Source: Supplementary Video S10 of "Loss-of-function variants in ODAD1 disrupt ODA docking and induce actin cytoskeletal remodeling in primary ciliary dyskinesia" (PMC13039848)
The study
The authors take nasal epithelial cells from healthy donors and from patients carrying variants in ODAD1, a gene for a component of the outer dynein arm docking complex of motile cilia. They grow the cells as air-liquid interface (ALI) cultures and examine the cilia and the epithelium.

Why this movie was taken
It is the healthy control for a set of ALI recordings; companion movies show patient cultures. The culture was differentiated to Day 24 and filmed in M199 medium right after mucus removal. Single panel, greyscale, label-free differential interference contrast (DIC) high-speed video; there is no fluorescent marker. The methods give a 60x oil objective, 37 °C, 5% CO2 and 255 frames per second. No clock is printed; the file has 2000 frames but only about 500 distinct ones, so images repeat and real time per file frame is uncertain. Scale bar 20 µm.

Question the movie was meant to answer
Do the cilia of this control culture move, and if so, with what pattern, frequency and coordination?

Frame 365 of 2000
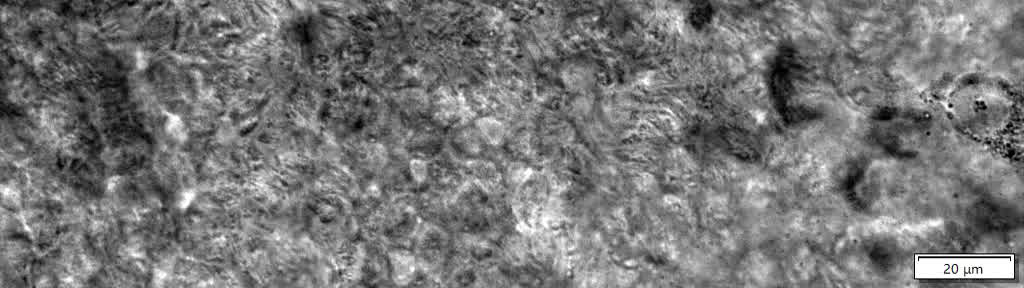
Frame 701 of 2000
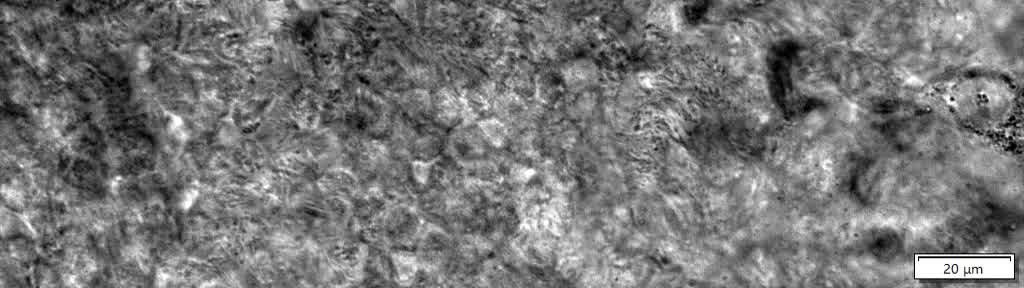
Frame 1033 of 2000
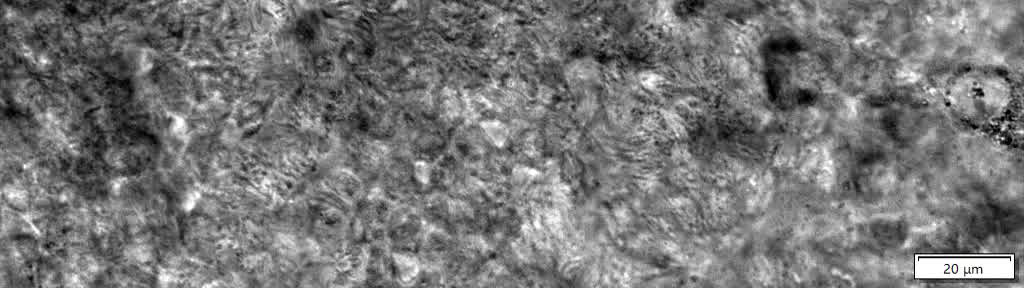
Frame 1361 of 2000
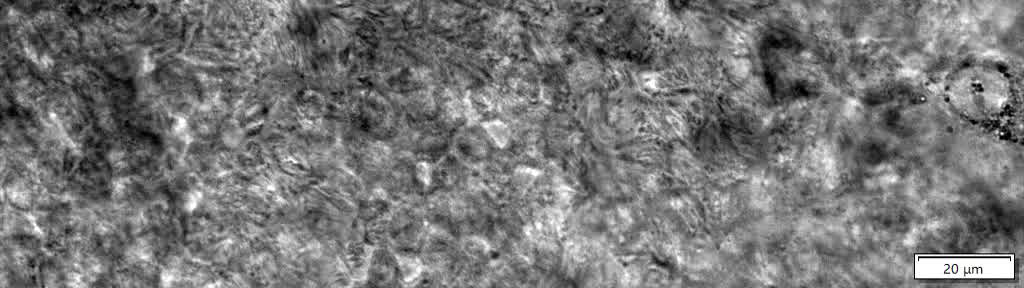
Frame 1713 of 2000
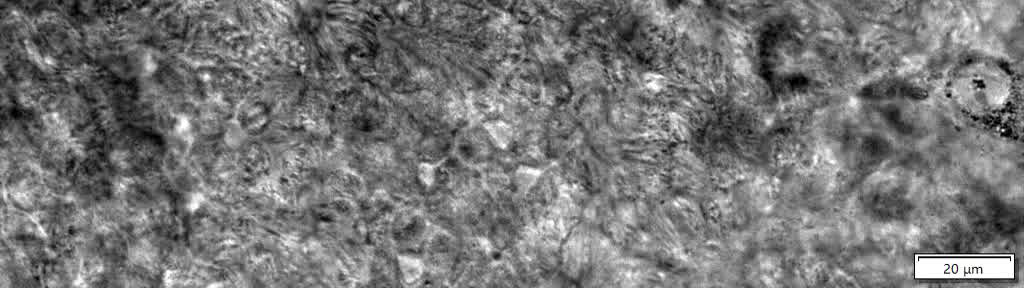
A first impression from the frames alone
The sliding end is probably being compressed or folded: the dark oval advances about twice as fast as the granule-rimmed body. The notes describe one sliding region. In the sheets and kymograph the dark oval follows a continuous slanted track, moving by my rough estimate 12-15 µm in the same general direction in which the granule-rimmed body moves about 7 µm. Two landmarks moving the same way at unequal speeds means the material between them must shorten, shear, or lie in separate layers. The dark crescent, ring and wedge between them are the structures that break up and are replaced by rounded patches, as expected if a loose sheet wrinkles. A strain gradient would explain the shape changes better than independent tilting of several remnants.

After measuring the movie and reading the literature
Overlapping layers slide past each other; no crumpling
In one film of a healthy airway culture, a blurred dark spot drifts about twice as fast as a nearby granule-rimmed cell, but the sharp detail between them moves almost as one piece over a stationary ciliated layer, so this is best read as overlapping layers and not as a sheet being squeezed.

The first reader saw something real, once, in one movie. At the sparsely ciliated end of this healthy nasal culture a dark oval travels about 71 pixels, roughly 14.5 µm, while the granule-rimmed cell ahead of it travels the same way by only 23 to 31 pixels, roughly 5 to 6 µm. It is not stage drift, because the densely ciliated field moves along the other axis as one block.

The proposed cause, one loose sheet being squeezed or folded, is not supported. Two limits come first: there is no focus series, so depth cannot be tested, and in the tightest windows on the oval the separation of motions is weak.

Ordinary tracking gives a patchwork of speeds that resembles strain, but it assumes one moving surface per place. I averaged each beat, shifted the images at trial velocities and asked which velocities sharpen the picture. In 12 of 26 tiles at this end fine texture sharpens at two velocities at once, that of the stationary ciliated field and that of the granule-rimmed cell; in the main ciliated field this happens in 0 of 30 tiles. An artificial two-layer movie gives back both. So two layers overlap, in about half of the tiles tested.

With the stationary layer removed, 25 of 30 tiles give a speed for the sliding layer, against 0 of 36 in the main field. Shortening over the movie is 4 %, with an interval from 11 % shortening to 4 % lengthening. If oval and granule-rimmed cell shared a sheet, about 26 % would be needed, and the same method recovers an imposed 26 % as 25.6 %. Mild shortening, a few per cent of shear, or a fold confined to the oval near the scale bar are not excluded.

The oval's double speed is carried by coarse contrast, and the oval fades, widens and passes through a ring-like stage. An out-of-focus object or shadow at another depth fits, but depth, layer order and driving force are inferred. A rolling or tilting thick fragment remains possible.

None of four other movies shows the pattern, but none is another control culture. The paper uses this movie only for beating, and the text passages, figures and supplement searched do not mention sliding. PMC13635642 already reports debris over airway cultures moving one way, faster with height. What is left is a caution: in this movie, single-plane DIC tracks mimic tissue strain.

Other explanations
(1) Compression or folding of one sheet (the finding): about 0.1. For: unequal landmark speeds, roughly ordered by y (30, 50, 70 px in kymographs); changing shapes; the sign of the residual (-4 %) is right and its interval reaches -11 %; local folding at the oval itself is not covered, since tiles near the scale bar were excluded. Against: the -26 % required is excluded for the fitted layer. (2) A thick fragment tilting or rolling: about 0.13, separate from the main estimate. For: speed ratio near 2, oval's darkness and width change. Against: body keeps its shape; no z data. (3) DIC shadow or focus change with no moving object: about 0.05. Against: smooth 71 px track; body stays sharp. Stage drift as sole cause: excluded, since the left field moves +x and this end -y. Splicing: no jumps; frame differences 12.1-14.1. Small shear or rotation of the sliding layer, up to about 7 %, is allowed by its vx gradient of 0.001±0.0003.

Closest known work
PMC13635642 (opened at passages), the nearest: third-harmonic imaging of human airway ALI cultures; debris in the mucus moves one way with speed rising with height above the cilia, 1.2-2.7 µm/s. Same: objects over one ciliated culture move in one direction at unequal speeds of similar size. Differs: depth measured and mucus present there; here one DIC plane after mucus removal, depth inferred. PMC10503848 (opened at passages): the apical mucus disc rotates and carries shed cells and debris over beating cilia; debris also enters beat-frequency maps. Differs: no two-layer separation. PMC7468155 and PMC10394421: abstracts only, cilia imaging methods. What is left as new: only that two superimposed motions can be separated in a single-plane DIC film and can mimic tissue strain.

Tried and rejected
Single-velocity tracking with 37 px windows: a patchwork of speeds that averages two layers; whole-end divergence -0.010±0.036 and column duy/dy -0.044±0.083 are therefore uninformative. Dark-centroid tracking of wedge and nucleoli: jumps between objects. One common third layer at -1.0 for all dark patches (suggested by): rejected, since crescent foot, bar and wedge give about -0.5 to -0.7 and only the oval about -1.0. Tiles reaching the scale bar in a check were dropped in the recount. Beat-amplitude maps: no useful signal at the oval. A check crashed at the image edge and was redone with padding.

